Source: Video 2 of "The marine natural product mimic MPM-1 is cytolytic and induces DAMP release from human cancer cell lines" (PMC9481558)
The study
The authors made MPM-1, a small amphipathic cationic compound modelled on the eusynstyelamides of arctic bryozoans, and test what it does to cultured cells as a candidate for injection into tumours.

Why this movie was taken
It belongs to a live imaging series varying MPM-1 concentration and cell density. HSC-3 cells (human oral squamous cell carcinoma) sit on fibronectin-coated glass in complete DMEM with 4.25 µM MPM-1, half the IC50 from a four-hour viability assay; a companion movie uses 8.5 µM. Seeding density was probably 75,000 cells/cm² (about 80% confluence), but this is not stated outright for this movie. Single grey panel, apparently transmitted light, with no fluorescent marker mentioned. Imaging began when MPM-1 was added, about every 3 min for 23 h; the printed clock runs from 0 to 22 hours. Many file frames are repeats. No scale bar visible.

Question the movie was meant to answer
Do the shape and movement of HSC-3 cells change over time at this concentration of MPM-1, and if so, when and how?

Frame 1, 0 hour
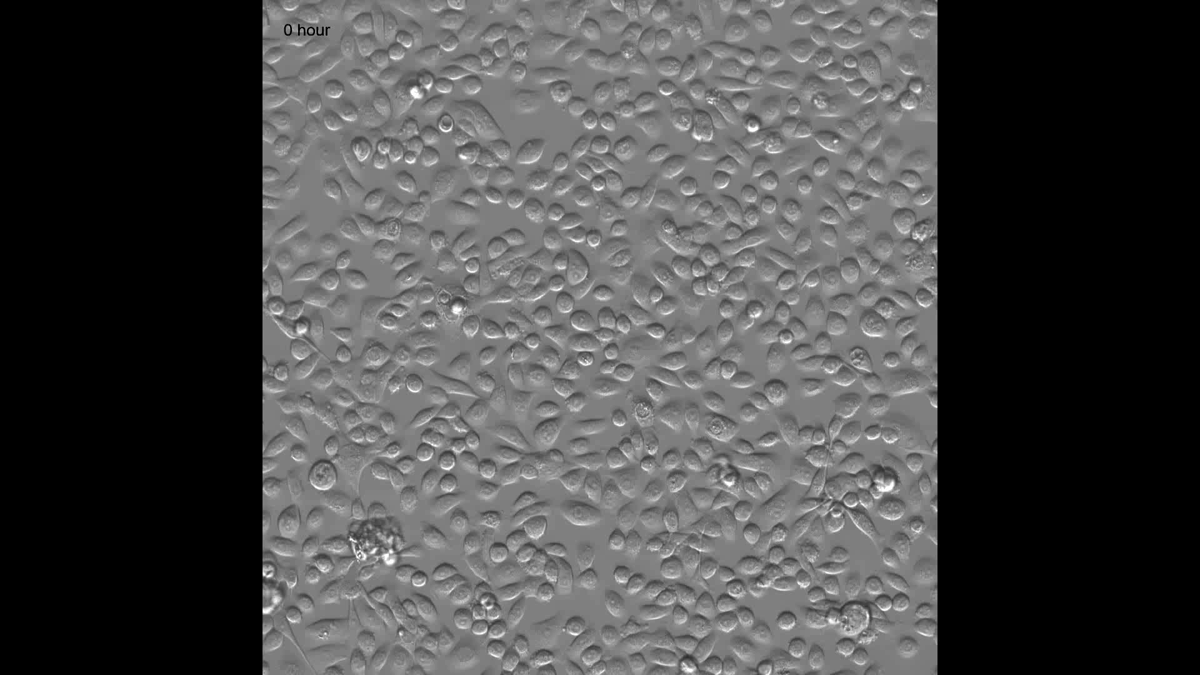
HSC-3 carcinoma cells are holding on to fibronectin as a living, mostly single-celled sheet at the moment MPM-1 reaches them. Integrins normally grip the fibronectin and couple it to actin, so that protrusion at the front and myosin-driven contraction at the rear spread the cell and move it; an intact plasma membrane keeps ion gradients and volume in check. MPM-1 is cationic and amphipathic, which suggests an attack on membranes, but close relatives of it largely spare bacteria and red blood cells, and MPM-1 itself is reported to be lysosomotropic (PMC10098121). It therefore probably crosses the plasma membrane and collects in acidic lysosomes, with direct surface damage as the alternative. At half the four-hour IC50, the test is whether cells tolerate this, adapt, or fail slowly.

The population is mixed at the start. Many cells are spindle-shaped or polygonal and flat, with visible nuclei and some long, thin processes, which indicates working adhesion. Many others are compact and domed, either incompletely spread after seeding or rounded for mitosis; one frame cannot separate these. A few are granular or blebbed, and a few highly refractile clumps look like dead or aggregated cells. Because the clock reads zero, these were probably present before treatment, so they form the baseline and not a drug response. Bare substrate remains between cells, leaving room to spread, migrate and divide.

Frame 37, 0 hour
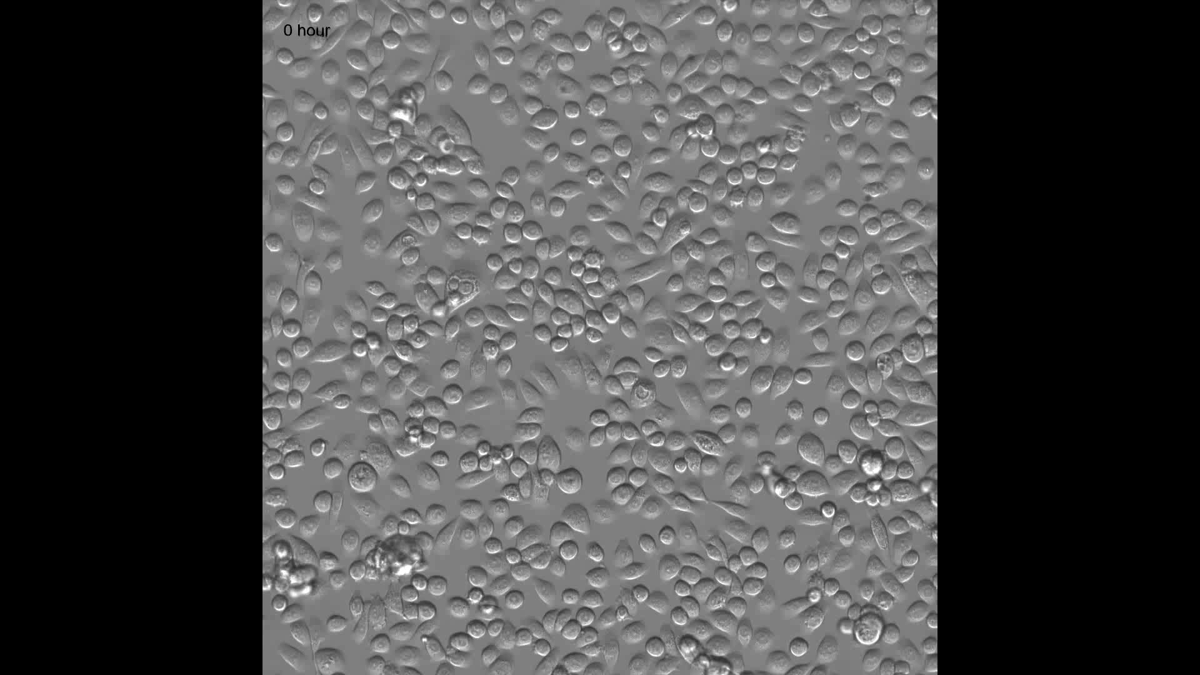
Within the first clock hour, the HSC-3 cells pull in and round up while continuing to move and exchange neighbours. The star-like group with long processes contracts into a tight knot of rounded cells, and a broad, flat cell beside the large round one shrinks to a compact, granular body early in the interval. More cells end up oval or domed and gathered in small clusters, with wider bare lanes between them.

Actomyosin contraction outpacing adhesion to fibronectin would explain this. MPM-1 may cause it by disturbing the membrane and perhaps letting in calcium, but handling or a medium change could also make cells retract, and this movie has no untreated comparison. Most cells keep smooth outlines and many still show nuclei, so there is no widespread lysis; retraction here is not death.

Continued spreading after seeding now looks a poor explanation for most domed cells, since the population trend is toward rounding.

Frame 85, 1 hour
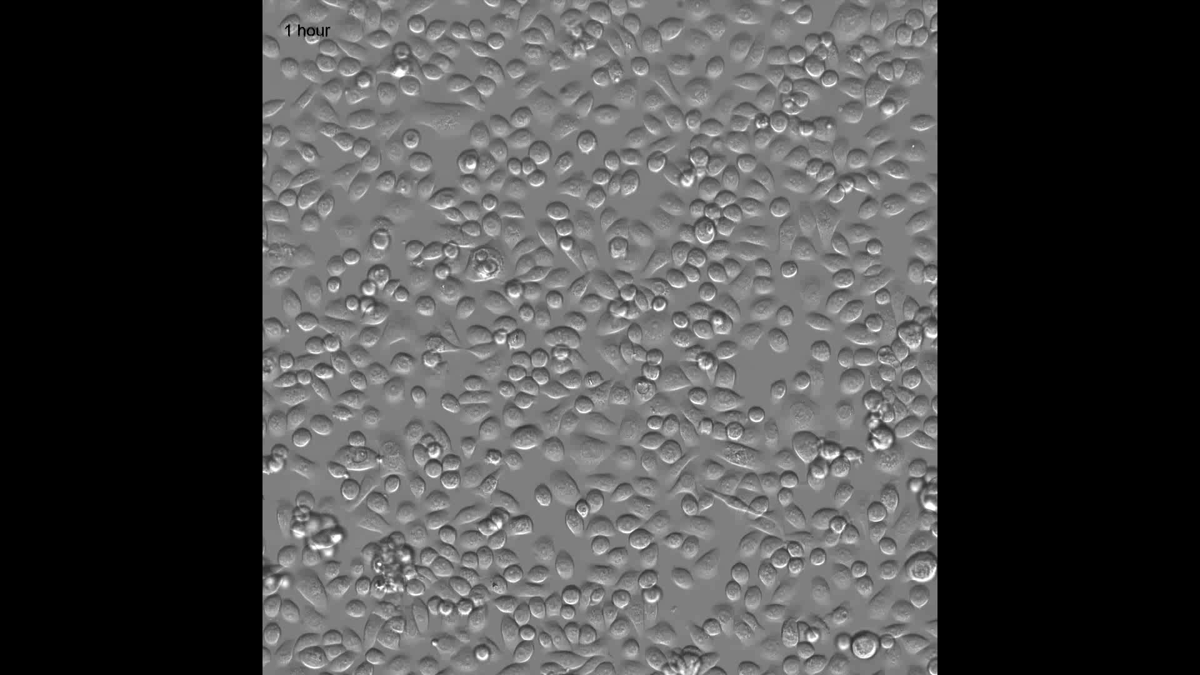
HSC-3 cells partly regain their hold on the fibronectin over this interval, so the early retraction is at least partly reversible. The clearest case is the large round cell beside its flat granular neighbour: it stays domed at first, then flattens fairly quickly into a broad, elongated cell that persists to the end. Elsewhere, more cells are spindle-shaped or polygonal with visible nuclei, although many small cells remain rounded. Renewed integrin adhesion and actin-driven protrusion probably explain this; exit from mitosis is possible for the large cell, but no division is clearly resolved.

My earlier dismissal of continued spreading after seeding was too strong, because recovery from handling, ongoing attachment or adaptation to MPM-1 could each produce this trend.

Cells still change neighbours and redistribute the bare lanes, which shows a working motility machinery and no widespread lysis. The refractile clumps loosen into beaded bodies, consistent with aggregated or dying cells coming apart. Another large round cell keeps its smooth outline without spreading.

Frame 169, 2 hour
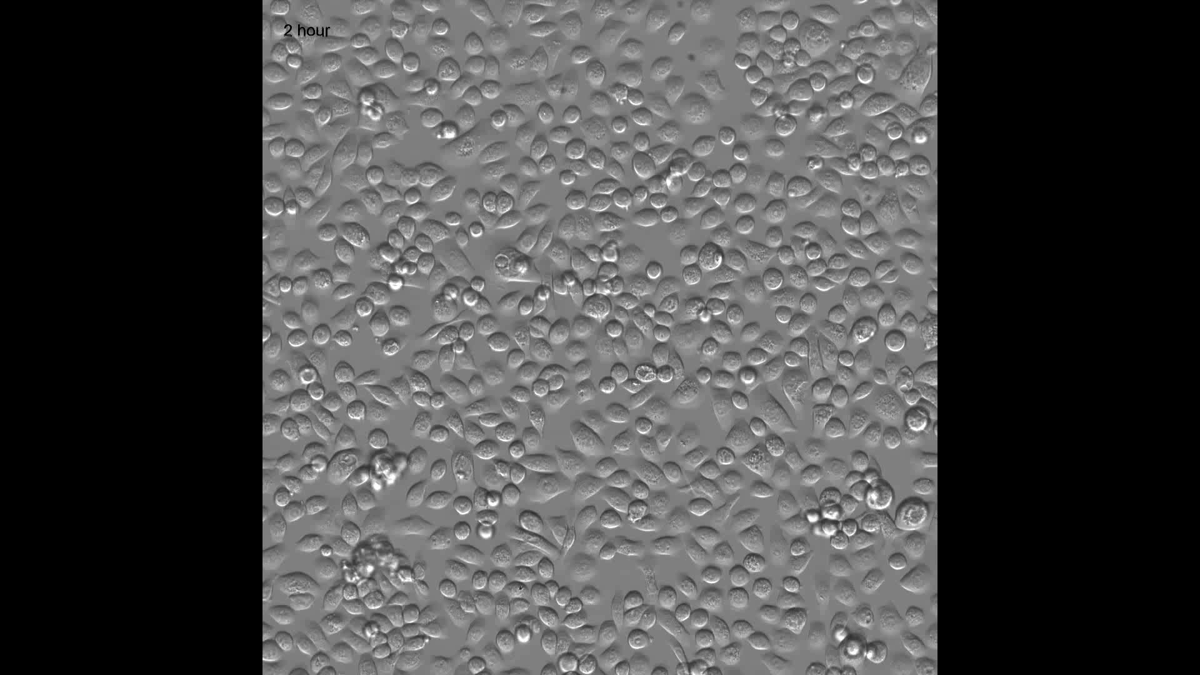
HSC-3 cells stay attached and motile through the second hour and spread slightly further: the share of substrate they cover rises by about two to four percentage points, the most so far, although rounded, spindle-shaped and flat polygonal cells still coexist. Actin-driven protrusion and integrin turnover probably now outweigh contraction by a little, strong enough for crawling and some flattening but not for a uniform sheet; cells entering the field could add to the cover. A tight group of rounded cells comes apart early in the interval and its members mix with their neighbours, so rounding has not immobilised the population or locked cells together.

One refractile clump travels as a unit and ends against a large, vacuolated cell. Living cells beneath it are probably carrying it. The earlier idea that the clumps were coming apart was too broad, since this one stays coherent while the other remains loose.

Several spread cells look more granular, possibly from vesicles or organelle stress, though focus also affects this texture. Most outlines remain smooth, so widespread lysis has not begun; tolerance and slow injury both remain possible.

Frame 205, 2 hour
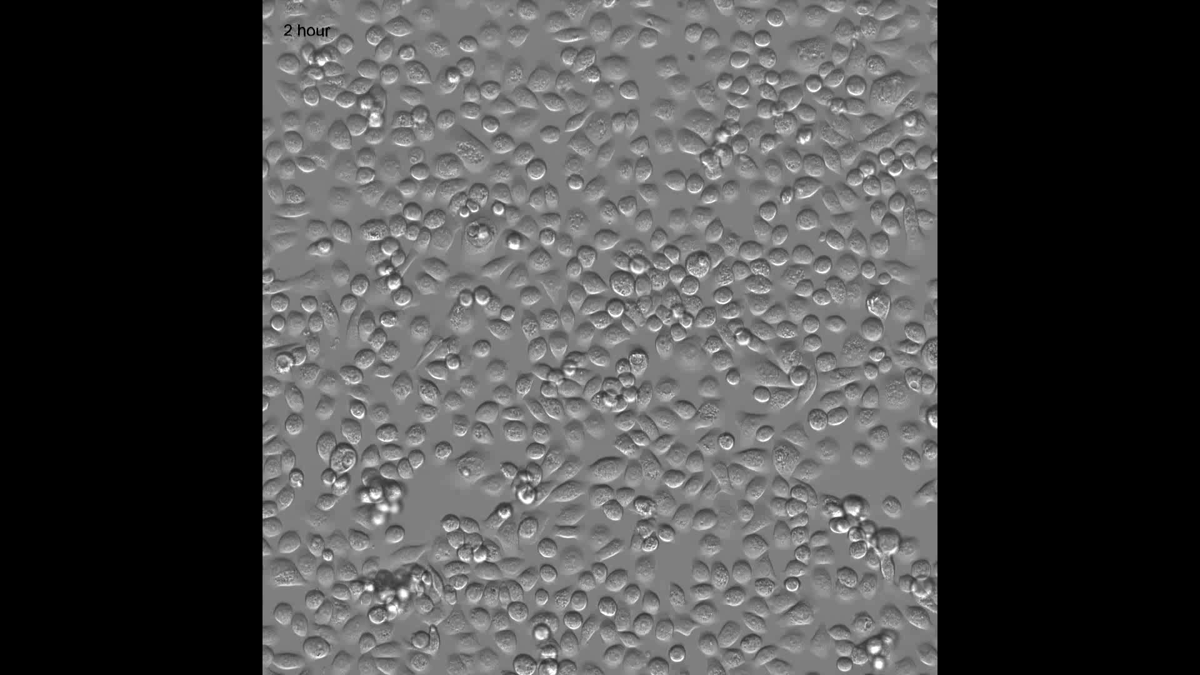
HSC-3 cells are still crawling, but more of them now favour contact with each other over spreading on fibronectin. Rounded cells draw together into a tight rosette midway through the interval, and a second group gathers nearby soon after; both persist, while the bare patch beside the coherent refractile clump widens. Fewer cells look drawn out into spindles. Myosin tension pulling against weakened fibronectin grip, with cadherin contacts holding cells that meet, would explain this. Crowding and ordinary HSC-3 clustering could do the same.

Contraction and release still work: one cell trails a long, thin process through mid-interval, then shortens it quickly, as expected when a rear adhesion finally lets go.

The loose, beaded clump condenses into a compact, refractile mass, so my note that it stays loose no longer holds; living cells beneath probably drag it together. Most cells keep smooth outlines, and some remain granular, so lysis is still not widespread.

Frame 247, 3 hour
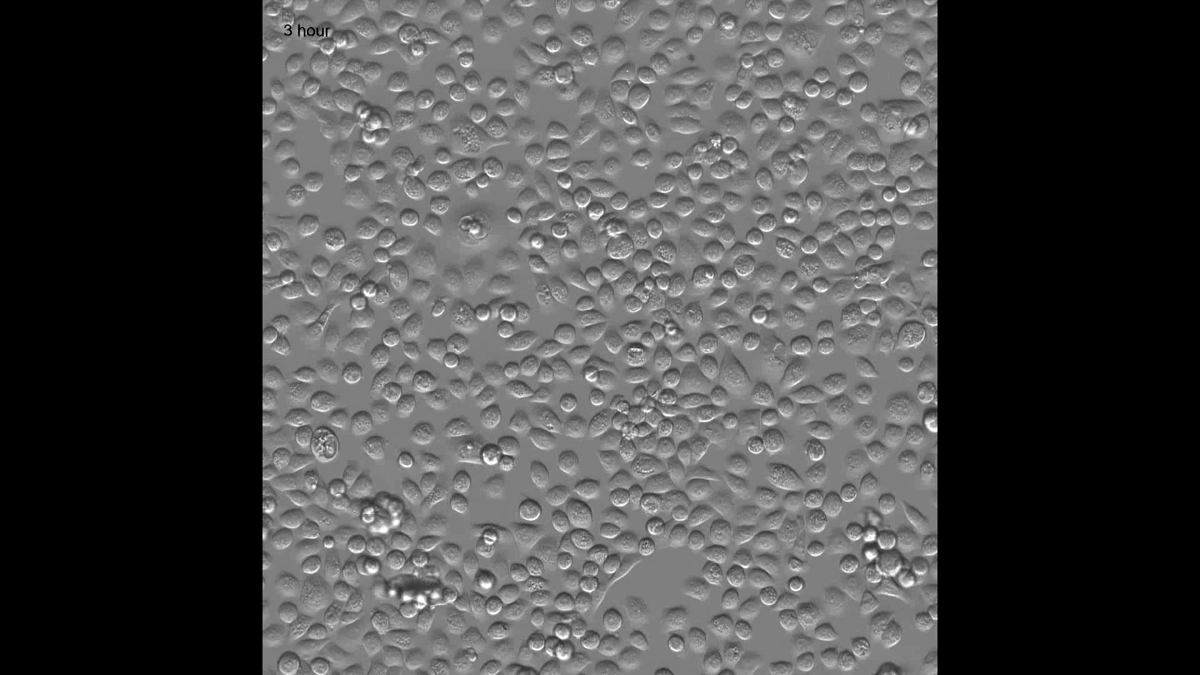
HSC-3 cells release some of their contacts and crawl back onto open fibronectin, so the clustering looks more like a passing state than the lasting preference I suggested. The small rosette beside the bare patch loosens early, and by mid-interval its members and their neighbours have entered that patch. Elsewhere another gap opens late, bordered by a cell stretched into a long, thin arc, as expected when a tail stays anchored while the body pulls away. Turnover of cadherin contacts and integrin adhesions, with myosin still generating force, probably explains both changes.

A refractile, rounded cell rides on a flat, elongated one as it moves, supporting the idea that living cells carry dead or poorly attached ones. Another cell rounds up, stays domed beside a flat granular neighbour and does not visibly divide, so mitotic arrest or loss of adhesion are both possible.

A large oval cell displays many prominent internal vesicles but keeps a smooth edge, perhaps reflecting organelle swelling. Most cells stay intact and motile, with no widespread lysis.

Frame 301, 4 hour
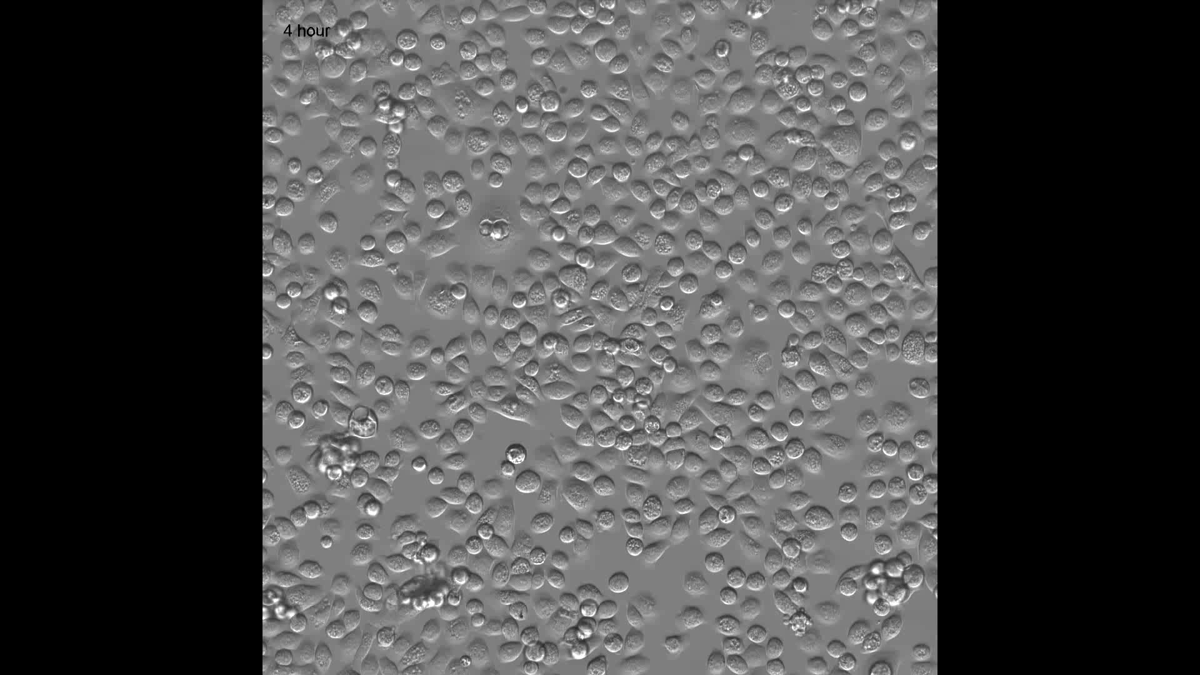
HSC-3 cells keep remodelling their contacts as they reach four hours, the duration of the viability assay, and most remain intact and motile, as expected at half that assay's IC50. The arc-shaped cell pulls in its tail by about mid-interval, which fits rear adhesions finally yielding to myosin tension. The loose group near the far edge of the field packs into a tight rosette instead, so clustering and dispersal run side by side.

The domed cell parts from its flat granular neighbour, which first narrows, then moves away late. The domed cell is left on bare substrate without visibly dividing, consistent with arrest or poor adhesion.

In the vesicle-filled cell, the many small compartments give way to fewer, larger vacuoles, suggesting fusion or swelling of endolysosomes. Closely related compounds enlarge the lysosomes of HSC-3 cells, and MPM-1 is thought to become trapped in lysosomes too (PMC10098121), so drug accumulation is a plausible cause, though nothing here labels these compartments. A small, knobbly, granular body, already lobed at the start, persists among otherwise smooth cells; it is probably a blebbing, dying cell, though debris could look similar. Injury therefore still looks sporadic.

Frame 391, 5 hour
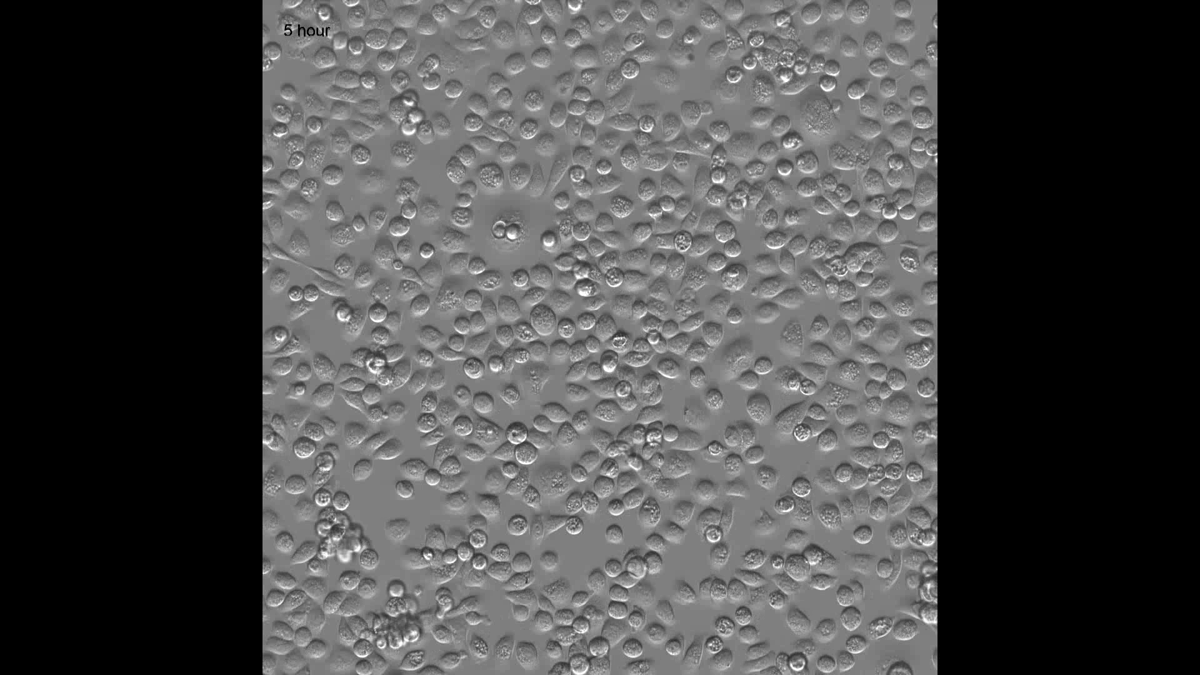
HSC-3 cells stay attached and crawl through the fifth hour with little change in their overall mix of shapes, but one already stressed cell fails. The heavily vacuolated cell beside the refractile clump still holds large, clear compartments early on, then quickly loses them and becomes a shrunken, knobbly body that persists among smooth neighbours. Vacuole rupture followed by cell shrinkage and blebbing would explain this, and weakens a harmless reading of its vacuolation. Expulsion of the vacuoles is also possible, and MPM-1 is not shown to be the cause.

A rounded cell next to a domed, refractile one puts out small surface bulges, then smooths again by late in the interval. Cortical actin probably detached locally and was rebuilt under the membrane, so blebbing here does not commit a cell to death.

Bare lanes open and partly refill as cells crawl, and a few cells draw out long processes, so adhesion and myosin-driven traction still work. Visible injury remains limited to individual cells.

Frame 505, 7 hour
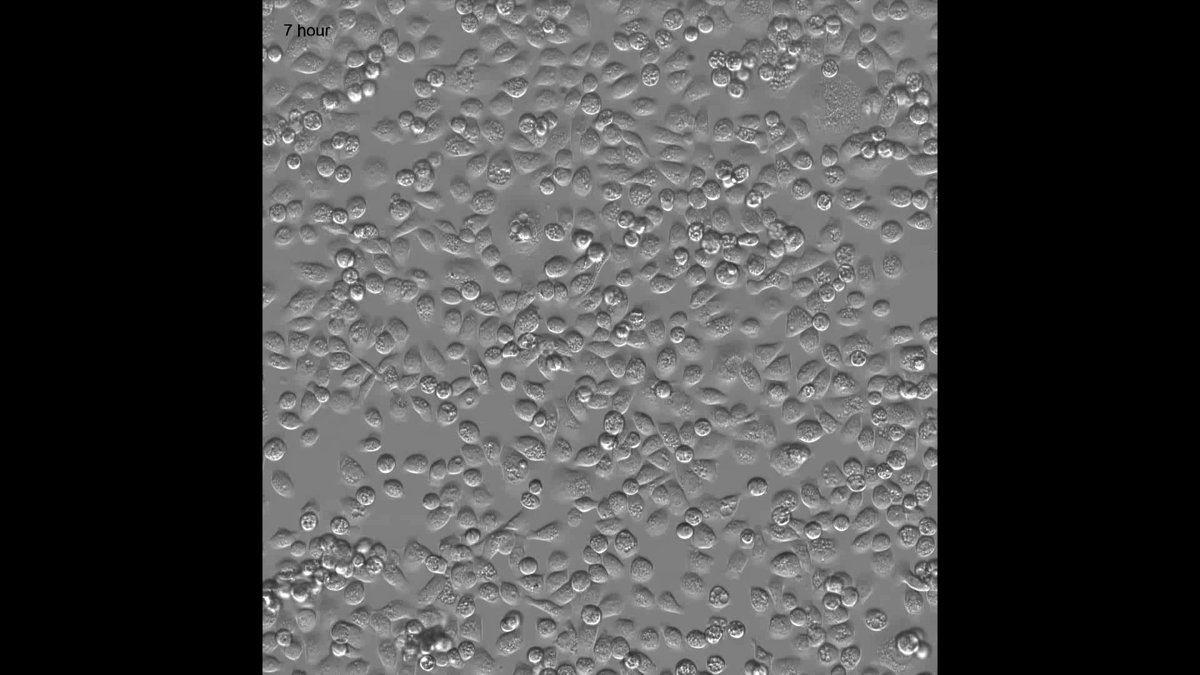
HSC-3 cells keep turning over their contacts and grip between five and seven hours, past the viability assay's duration, without collective failure, but more of them fill with coarse granules and begin to dome late in the interval. Granular or vacuole-filled cells become clearly commoner, among spread and rounded cells alike. MPM-1 is thought to become trapped in lysosomes and disturb them, and related compounds enlarge the lysosomes of HSC-3 cells (PMC10098121), so the granules are probably swollen endolysosomes, though no marker shows this.

Rounded cells gather into a tight rosette early, shrink to a close pair as neighbours leave, then separate, and spindle-shaped cells with thin processes occupy that area by the end. Renewed integrin grip and protrusion probably pull the cells apart. A domed pair is replaced early by broad, granular cells, most simply because at least one flattened, so rounding remains reversible.

The large, flat cell beneath two refractile bodies keeps its broad margin until late, when a more compact, granular cell surrounds several bodies. It may be retracting, engulfing dying neighbours or fragmenting with them. Another very flat cell's granules disperse over a wider area, through extreme spreading or loss of integrity.

One refractile clump merges late with material arriving from the edge, while the other compacts. Most cells keep smooth outlines and crawl.

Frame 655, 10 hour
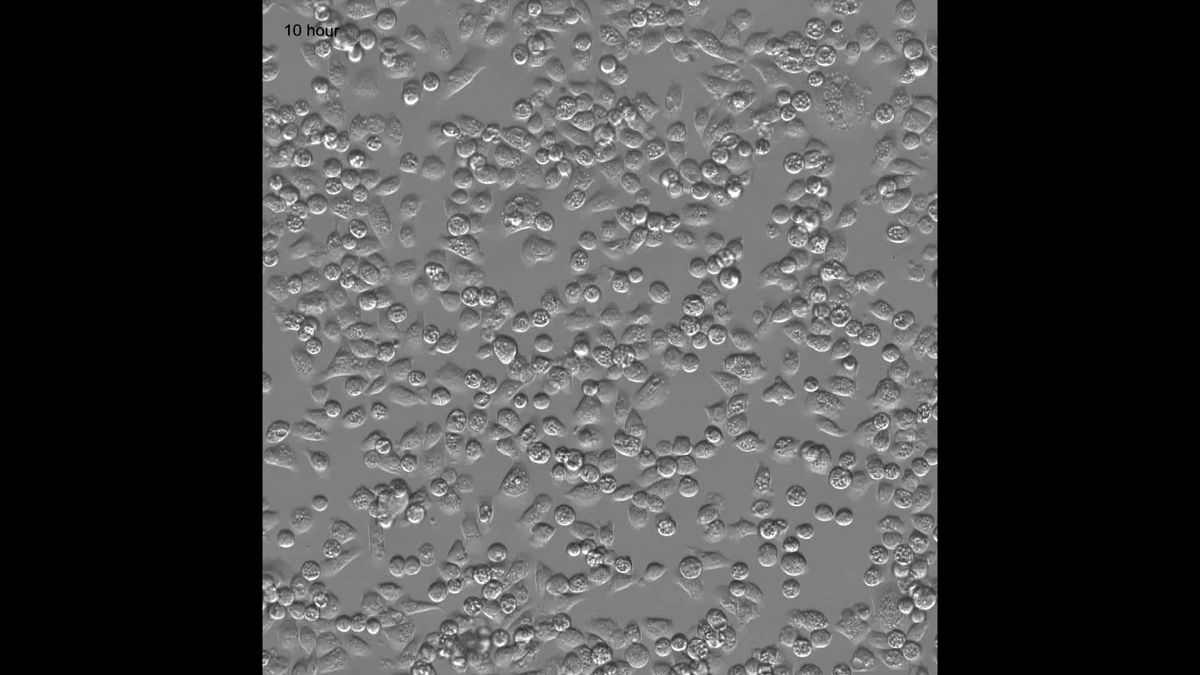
HSC-3 cells lose ground on the fibronectin between seven and ten hours: they gather into chains and loose islands, and the bare lanes between them widen steadily from about mid-interval. More cells look rounded and coarsely granular, so contraction and cell-cell contact probably now outweigh spreading. Slow organelle stress from MPM-1 would fit, but ordinary HSC-3 clustering could also open lanes, and some cells may have detached.

Motility persists. One cell trails a long, thin process, then loses it by mid-interval, and another elongates late and shortens into a broad, granular body. A large domed cell stays round throughout without visibly dividing, longer than a typical mitosis, favouring arrest or poor adhesion.

The very flat cell's granules stay in one bounded patch and become more distinct, which weakens my suggestion that it had burst. The large vacuolated cell keeps its compartments as its margin draws in. Part of the edge clump travels inward, probably carried by living cells. Widespread lysis is still absent.

